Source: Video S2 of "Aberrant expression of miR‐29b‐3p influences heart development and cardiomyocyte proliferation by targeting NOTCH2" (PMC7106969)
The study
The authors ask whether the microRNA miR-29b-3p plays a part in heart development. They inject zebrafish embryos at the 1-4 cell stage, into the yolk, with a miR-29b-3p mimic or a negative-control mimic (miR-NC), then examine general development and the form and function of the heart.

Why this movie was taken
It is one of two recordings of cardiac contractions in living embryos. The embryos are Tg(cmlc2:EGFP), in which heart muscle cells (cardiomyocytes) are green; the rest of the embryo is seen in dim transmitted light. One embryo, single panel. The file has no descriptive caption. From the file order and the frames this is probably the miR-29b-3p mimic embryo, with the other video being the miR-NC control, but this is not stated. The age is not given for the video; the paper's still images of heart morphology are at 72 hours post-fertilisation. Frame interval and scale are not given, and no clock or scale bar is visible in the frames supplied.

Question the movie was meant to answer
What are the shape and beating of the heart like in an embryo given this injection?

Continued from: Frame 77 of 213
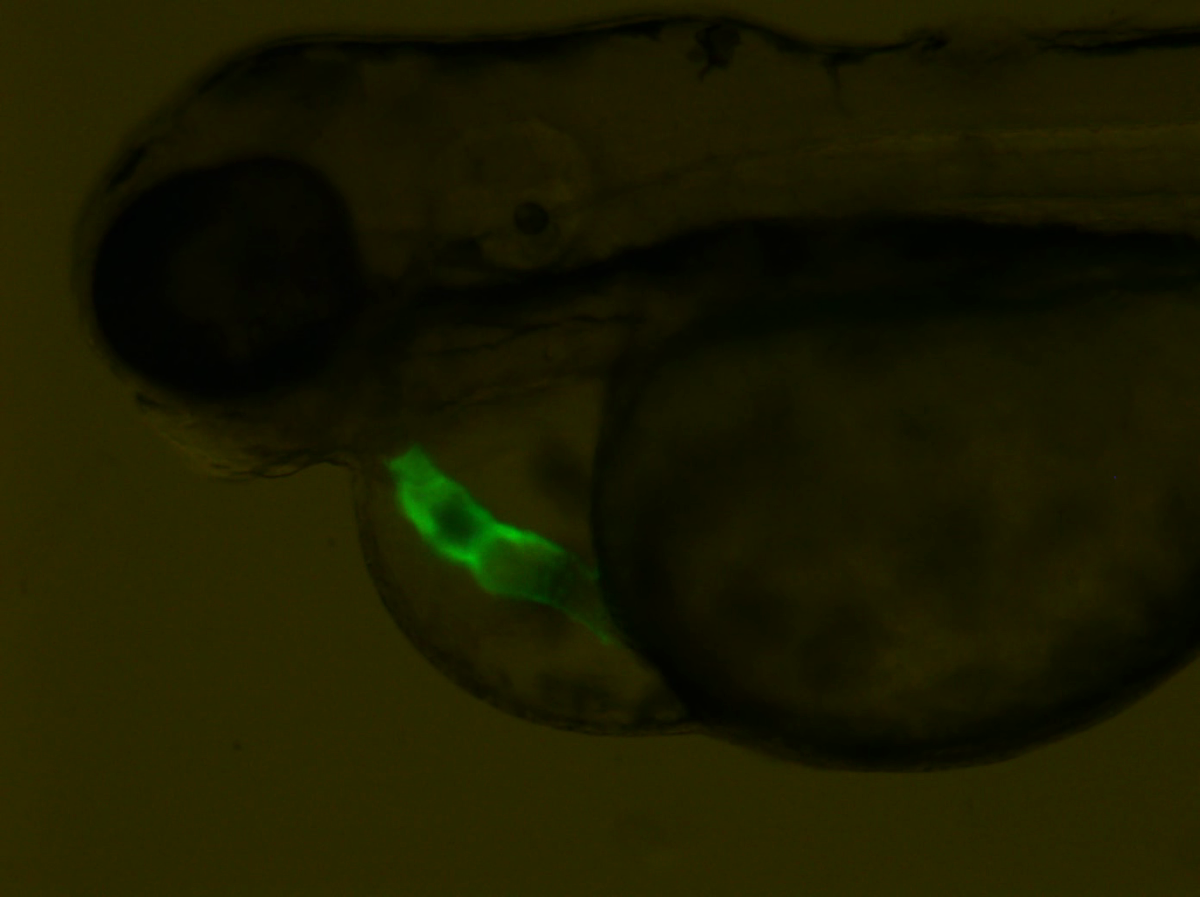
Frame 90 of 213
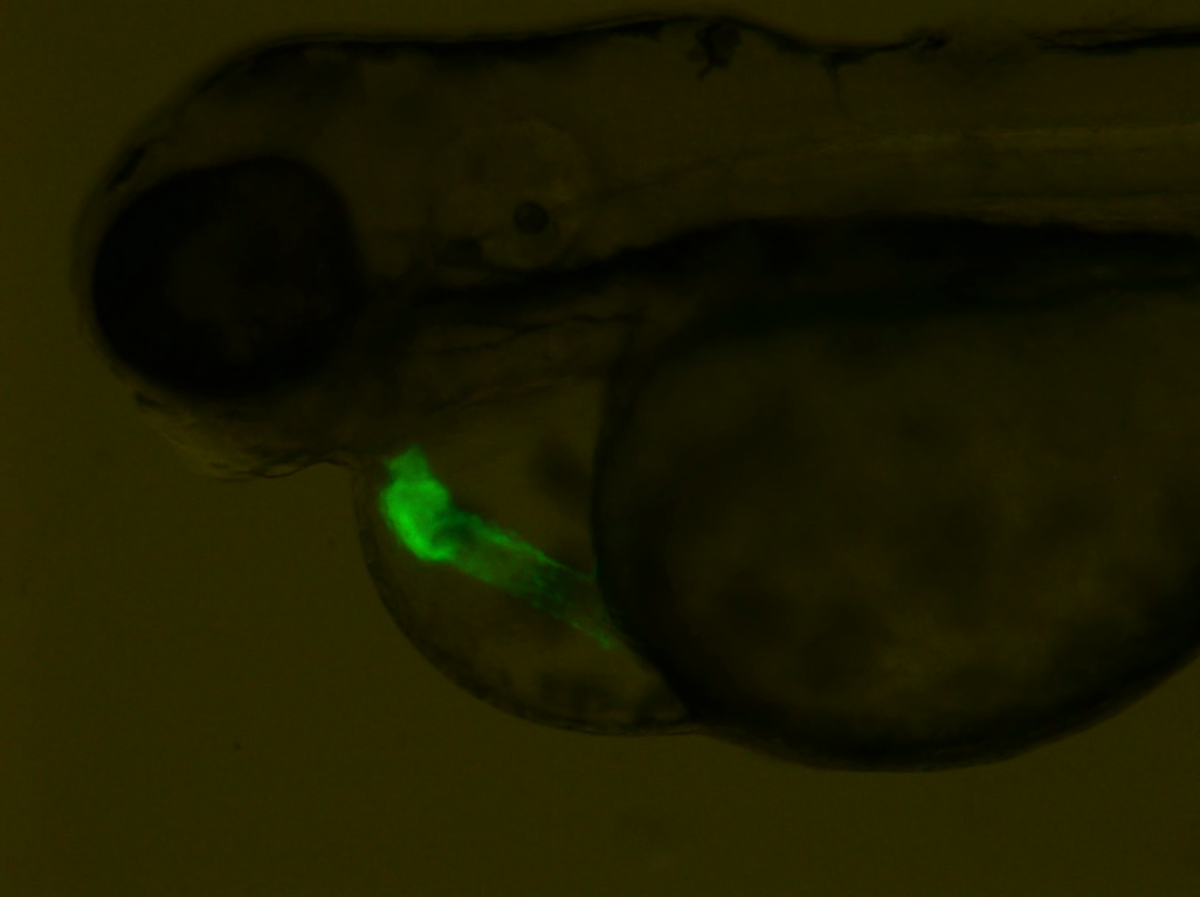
The ventricle has completed its fourth emptying. Its cmlc2:EGFP-marked walls enclose a dark lumen through frame 81, and by frame 82 they have closed into a compact mass with the canal drawn toward the outflow end. The collapse looks abrupt because it falls between two successive images; an intermediate shape like that of the third beat could have passed unseen, so the two beats need not differ.

The filled shape spans two images here instead of one. That can come from when each image fell in the beat, so it does not show a longer filling.

As the ventricle shortens, the atrium lengthens and widens toward the yolk, probably refilling as its own muscle relaxes and the canal pulls on it. Its wall looks patchy there, consistent with thin, stretched muscle, although a change of focus could do the same. The dark curved fold at the canal returns and persists to frame 90, so it probably reflects the inlet deforming with each contraction. The heart does not loop even when contracted.

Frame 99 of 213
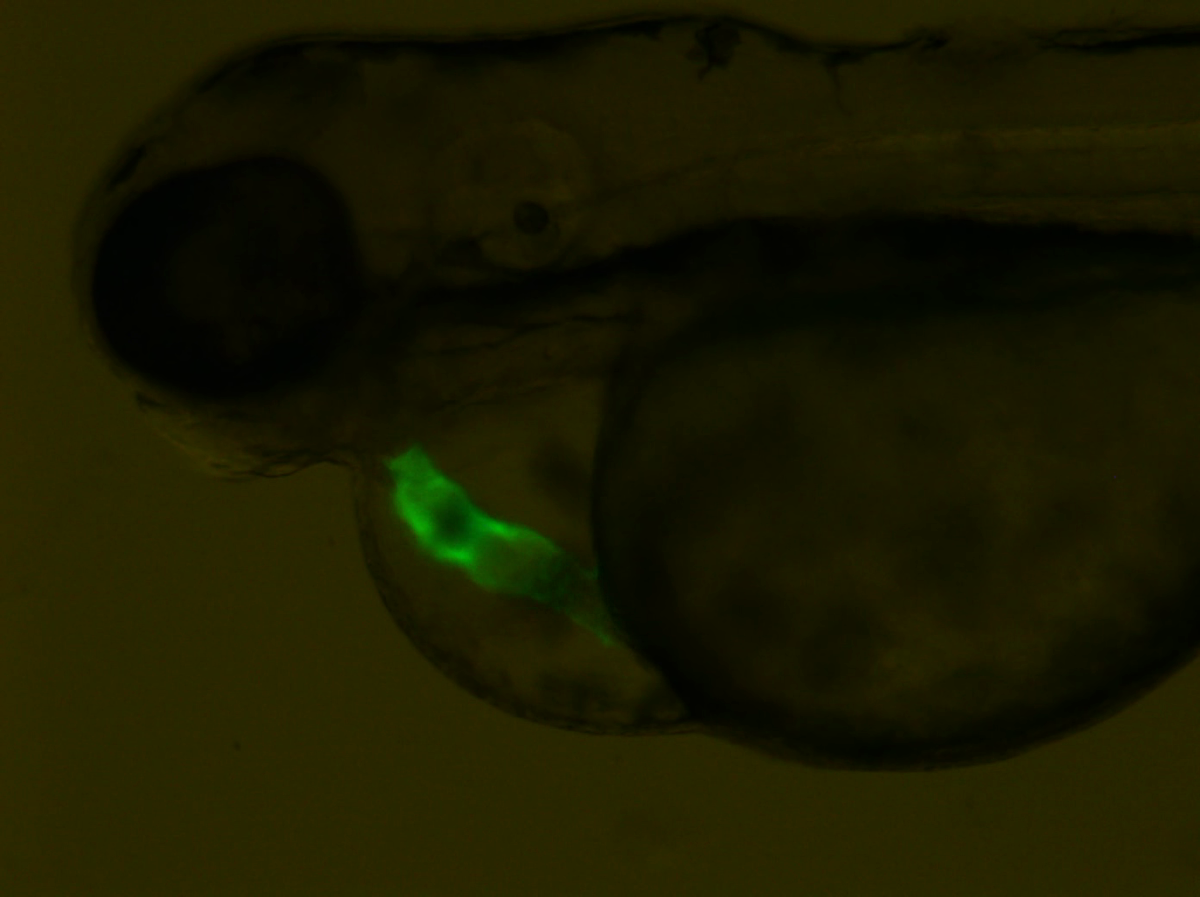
The ventricle has relaxed and filled for the fifth time, and by the last frame it is starting to contract. At frames 91–94 the cmlc2:EGFP-marked ventricle begins to let go: the canal edges toward the yolk and the atrial wall looks smoother, without a clear lumen. By frame 95 its walls have parted around a dark lumen, about 22 frames after the last opening, so the rhythm remains nearly regular. The front of the atrium already bulges, but its yolk end stays broad through frame 98, so its contraction has probably only just begun.

By frame 99 the atrium's venous end has narrowed, behind a sharper canal waist. The canal lies about where it did at frame 95, so the atrium is no shorter, and passive shortening explains the narrowing poorly; a contraction starting at the venous pole, where pacemaker cells normally lie, fits better.

The ventricle at frame 99 is also broader, with a rounder lumen and thicker-looking walls, so its cardiomyocytes have probably begun to shorten while the atrium is still narrow. Atrial push followed by ventricular contraction is the normal order. Because the ventricle lets go before the push, much of the compact phase is likely sustained contraction or slow relaxation.

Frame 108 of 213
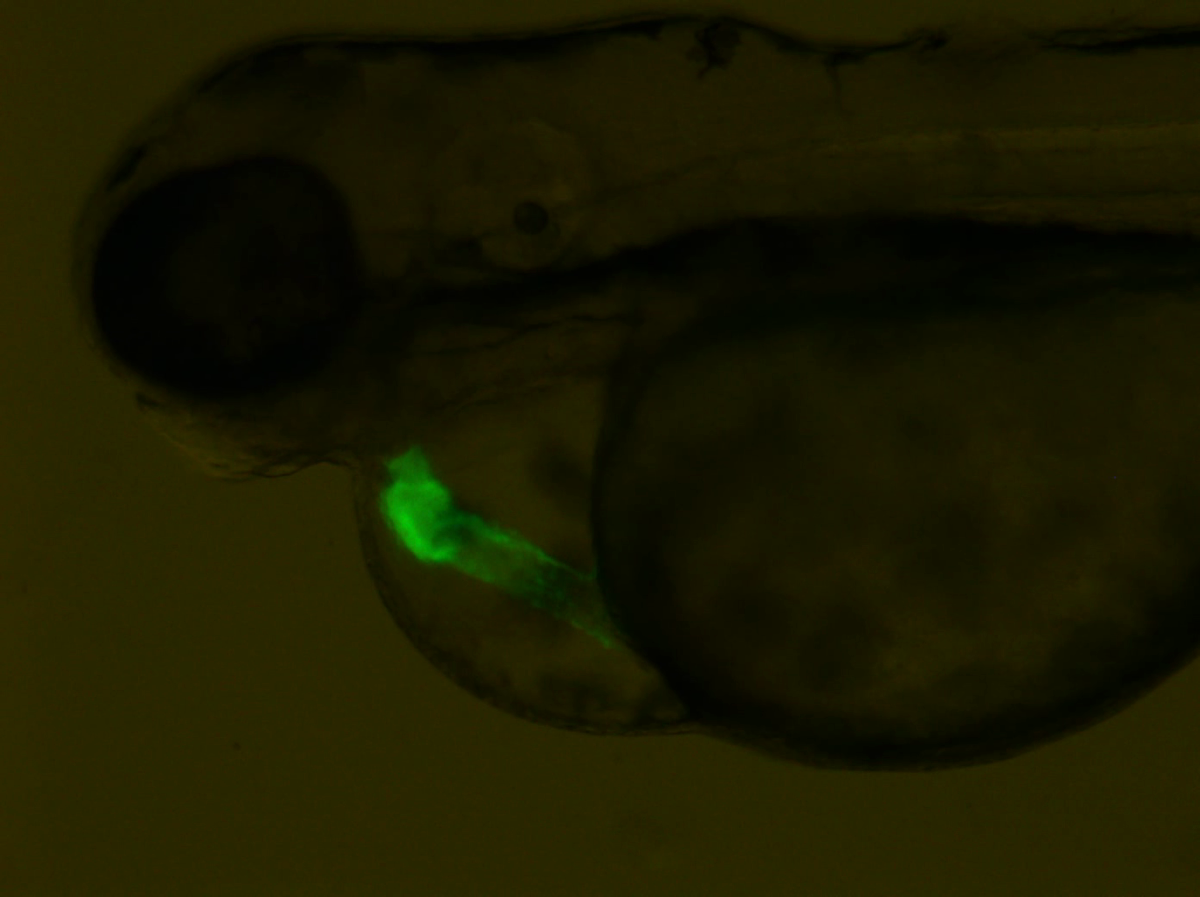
The ventricle has emptied for the fifth time. At frames 99–103, which repeat one image, its cmlc2:EGFP-marked walls are thick and rounded around a lumen, with the atrium narrowed toward the yolk, so contraction was probably already under way. By frame 104 the ventricle is compact, the canal has been pulled toward the outflow end, and the atrium has lengthened and widened toward the yolk, probably as its muscle relaxes and it refills.

This matches the fourth beat in order: atrial push, then ventricular collapse. One emptying for each atrial push supports one-to-one conduction across the canal rather than block, but the coarse sampling cannot give the delay between them.

Through frame 108 the ventricle rounds up further, so its cardiomyocytes probably keep shortening after the main collapse. The dark fold deepens roughly where the ventricular lumen was, now at the inlet on the atrial side. It could be the inlet bending or blood there, perhaps including some pushed backward; without visible flow, regurgitation can be neither shown nor excluded.

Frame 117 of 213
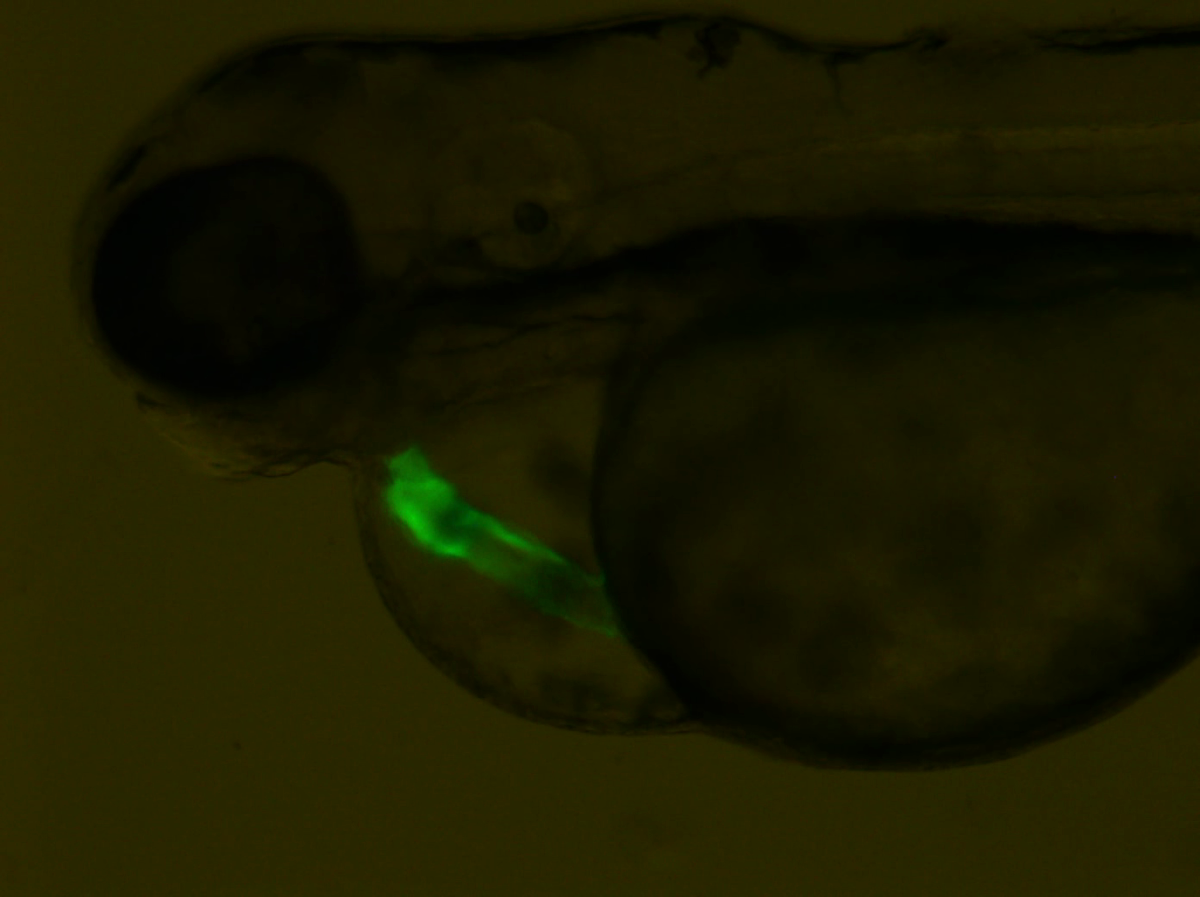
The ventricle has begun its sixth relaxation, still on a nearly regular rhythm: this opening comes about 22 frames after the last, like most before it. Through frame 115 the cmlc2:EGFP-marked ventricle stays compact, with the dark fold at its inlet, for roughly half the cycle. By frame 117 it has lengthened toward the yolk, its walls are parting on the canal side, and the fold has merged into the opening lumen. The inlet therefore probably unfolds as the cardiomyocytes let go.

The atrium is still broad near the yolk and has not clearly narrowed, so its push again seems to come after the ventricle opens. The early lengthening is then probably ventricular relaxation, helped by recoil of the stretched heart, with some passive filling.

The atrial wall looks smoother now than during the compact phase. Its earlier patchiness may thus partly reflect being pulled long with each ventricular contraction, though a shift in focus could do the same.

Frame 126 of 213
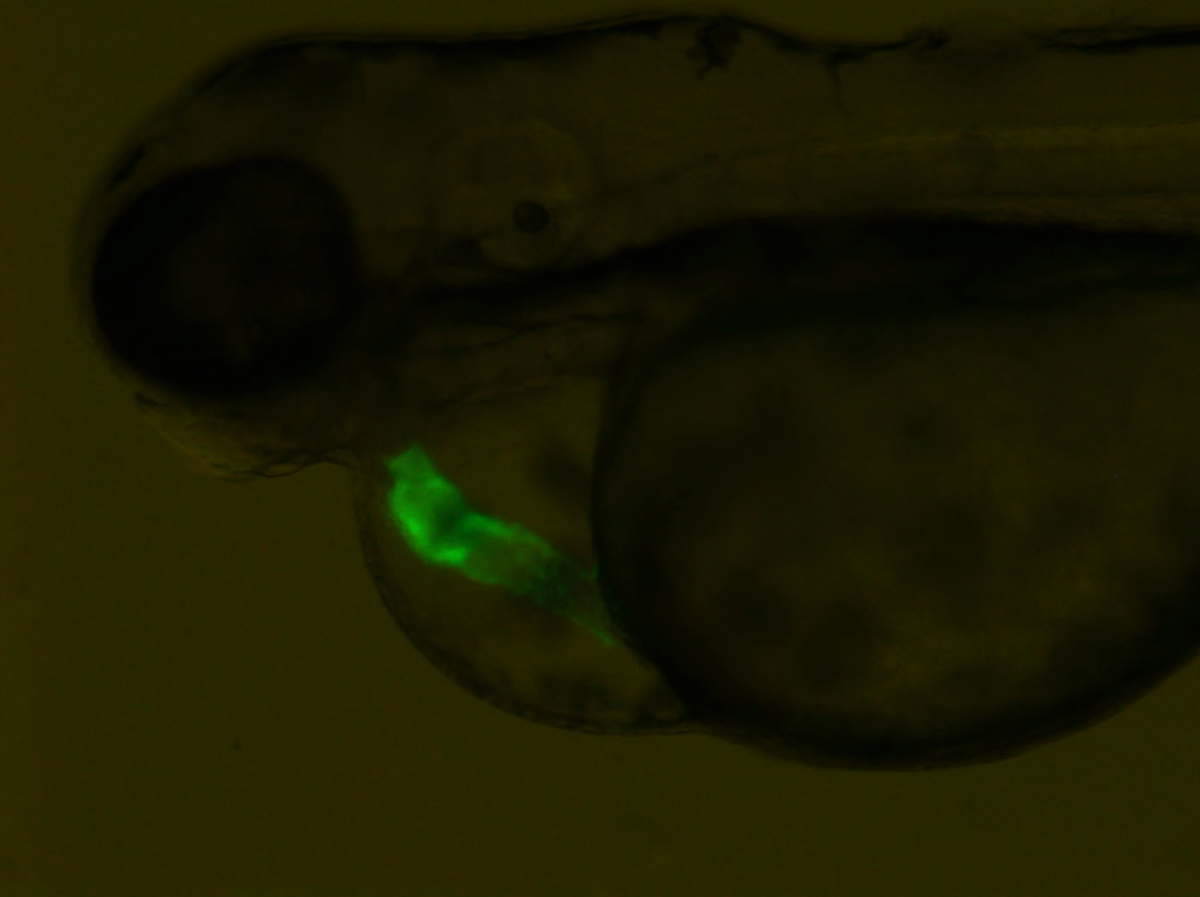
The heart has carried its sixth beat from partial relaxation, through an atrial push, into ventricular contraction. At frames 117–121 the ventricle is only partly open and the atrium broad. By frame 122 the atrium has narrowed at the yolk and bulges, brighter, behind a sharp canal waist, while the cmlc2:EGFP-marked ventricular walls enclose a much larger, darker lumen, so the atrial push probably supplies much of this beat's filling.

By frame 126 the ventricle is shortening and rounding, and the canal has moved back toward the outflow end. The atrium has already lost its bulge, dimmed and turned speckled, and its wall near the yolk has begun to move outward, though it is not yet as broad as at frame 117. Atrial relaxation and the pull of the shortening ventricle therefore overlap here, and this step cannot separate them. Ventricular contraction following the atrial push again fits one-to-one conduction.

The lumen has shrunk to a pocket on the canal side, so the dark fold seen during earlier contractions is probably a remnant of it near the inlet.

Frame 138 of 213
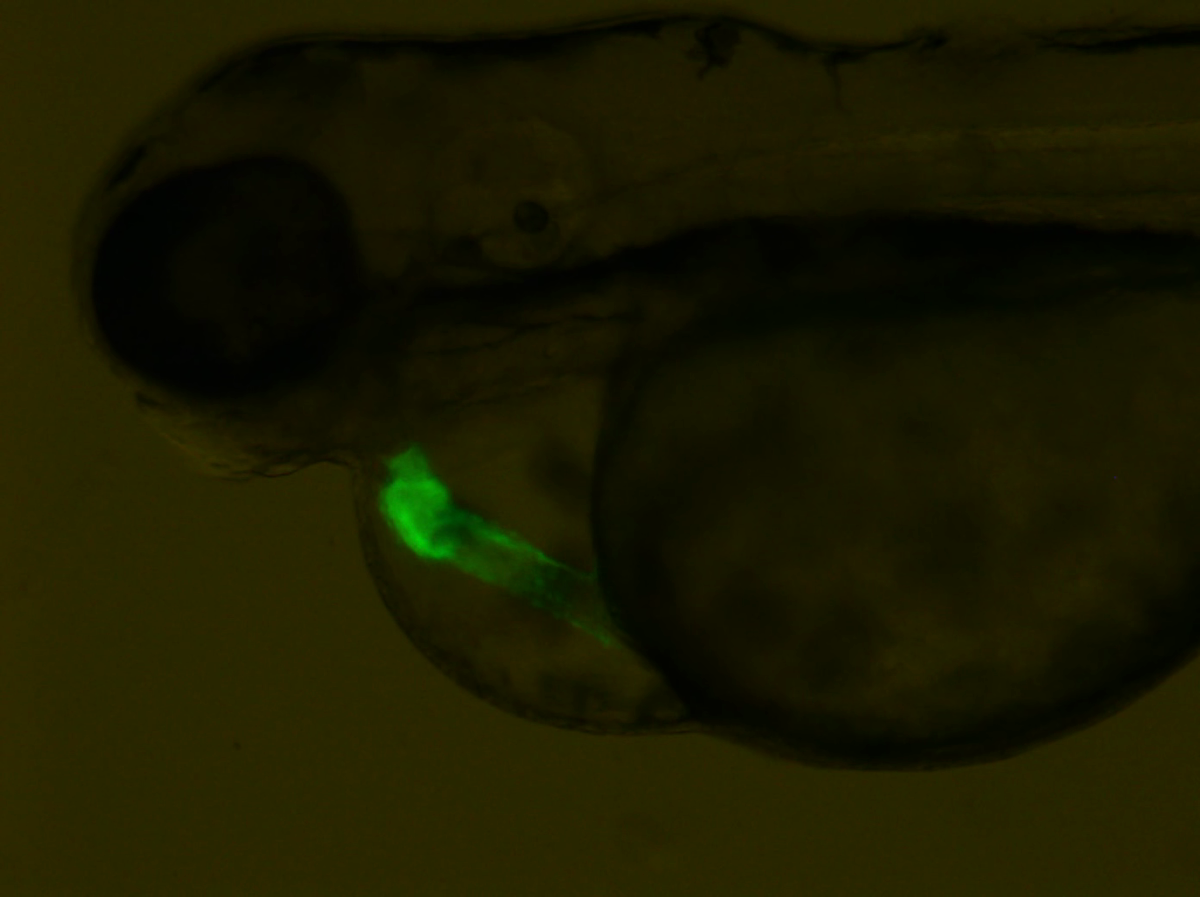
The ventricle finishes its sixth contraction as the atrium refills. At frames 126–130 the ventricle is partly shortened, with a dark pocket on the canal side, and the atrium is already long, dim and speckled, its yolk end partly widened. By frame 131 the cmlc2:EGFP-marked ventricular walls have closed into a compact mass, drawn toward the outflow end, and the atrium is longer and slightly wider toward the yolk. To frame 138 the ventricle changes little, rounding slightly, so its cardiomyocytes probably keep shortening or hold tension.

The atrium lengthens and widens while the ventricle is still emptying, which fits atrial relaxation helped by the pull on the canal. The patchy wall again accompanies this stage.

This emptying shows an intermediate shape, like the third beat's. The holds of several frames followed by jumps are repeated camera images, renewed about every four or five frames; the order of chamber events and the near-regular rhythm stand, but pauses within a beat cannot measure conduction delay.

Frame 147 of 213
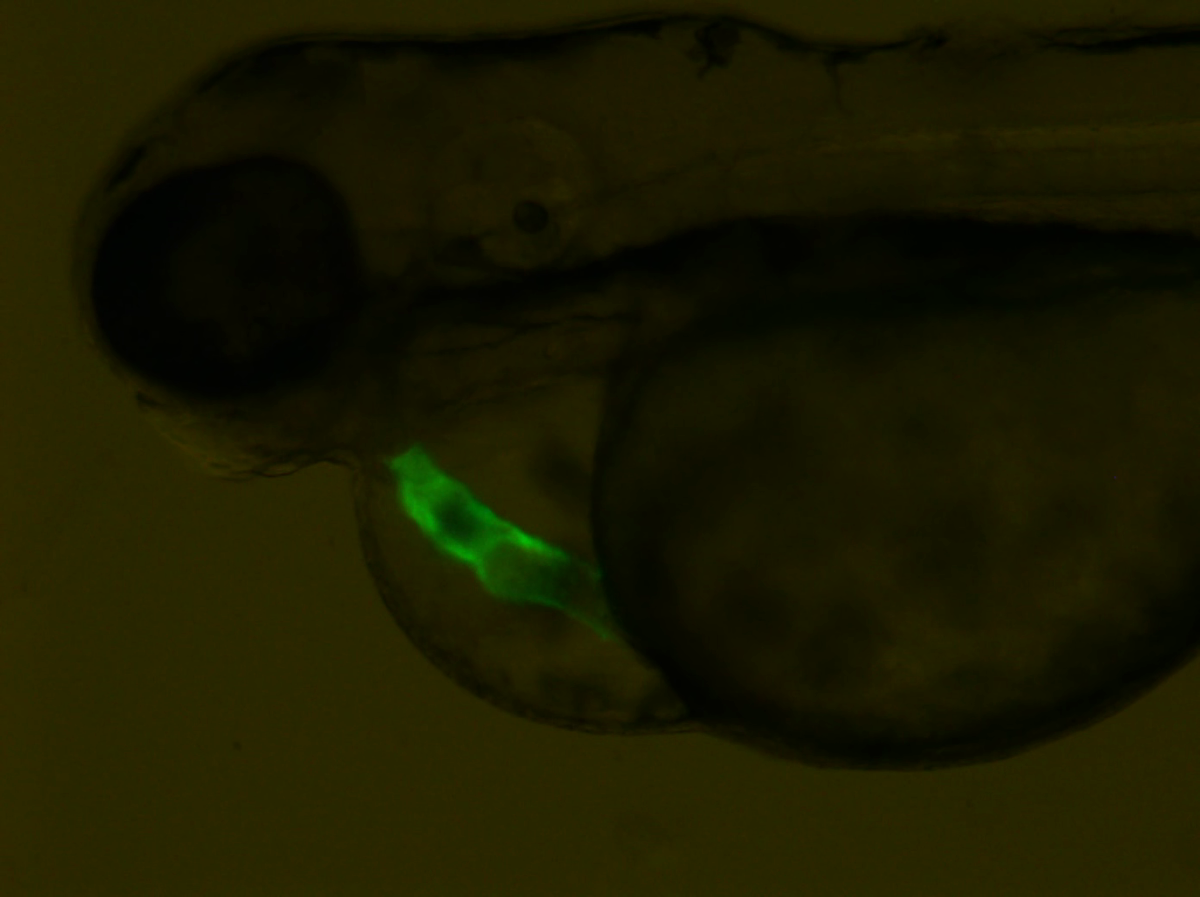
The heart has begun its seventh filling on schedule. By frame 139 the ventricle has lengthened and its cmlc2:EGFP-marked walls have parted around a lumen, while the atrium is still broad to the yolk, so ventricular relaxation and recoil have probably come first. The front of the atrium already bulges slightly, so its own contraction may just be starting. By frame 143 the atrium has narrowed at its venous end, its walls have brightened, it bulges behind a sharp canal waist, and the ventricular lumen is darker and longer. An atrial contraction sweeping from the yolk side would explain both. Frames 143–147 repeat one image, with the ventricle still filled.

Seven fillings at such even spacing support a steady pacemaker. The compact phase before this one appeared in only two images, after one of partial emptying; with about five images per beat, that is no evidence that its length varies.

The atrial wall does not lose its speckle at once. Dots remain along its lower wall near the yolk at frames 139–142 and have largely gone by frame 143, when the wall is shorter and brighter; contraction of the muscle or a change of focus could explain it.

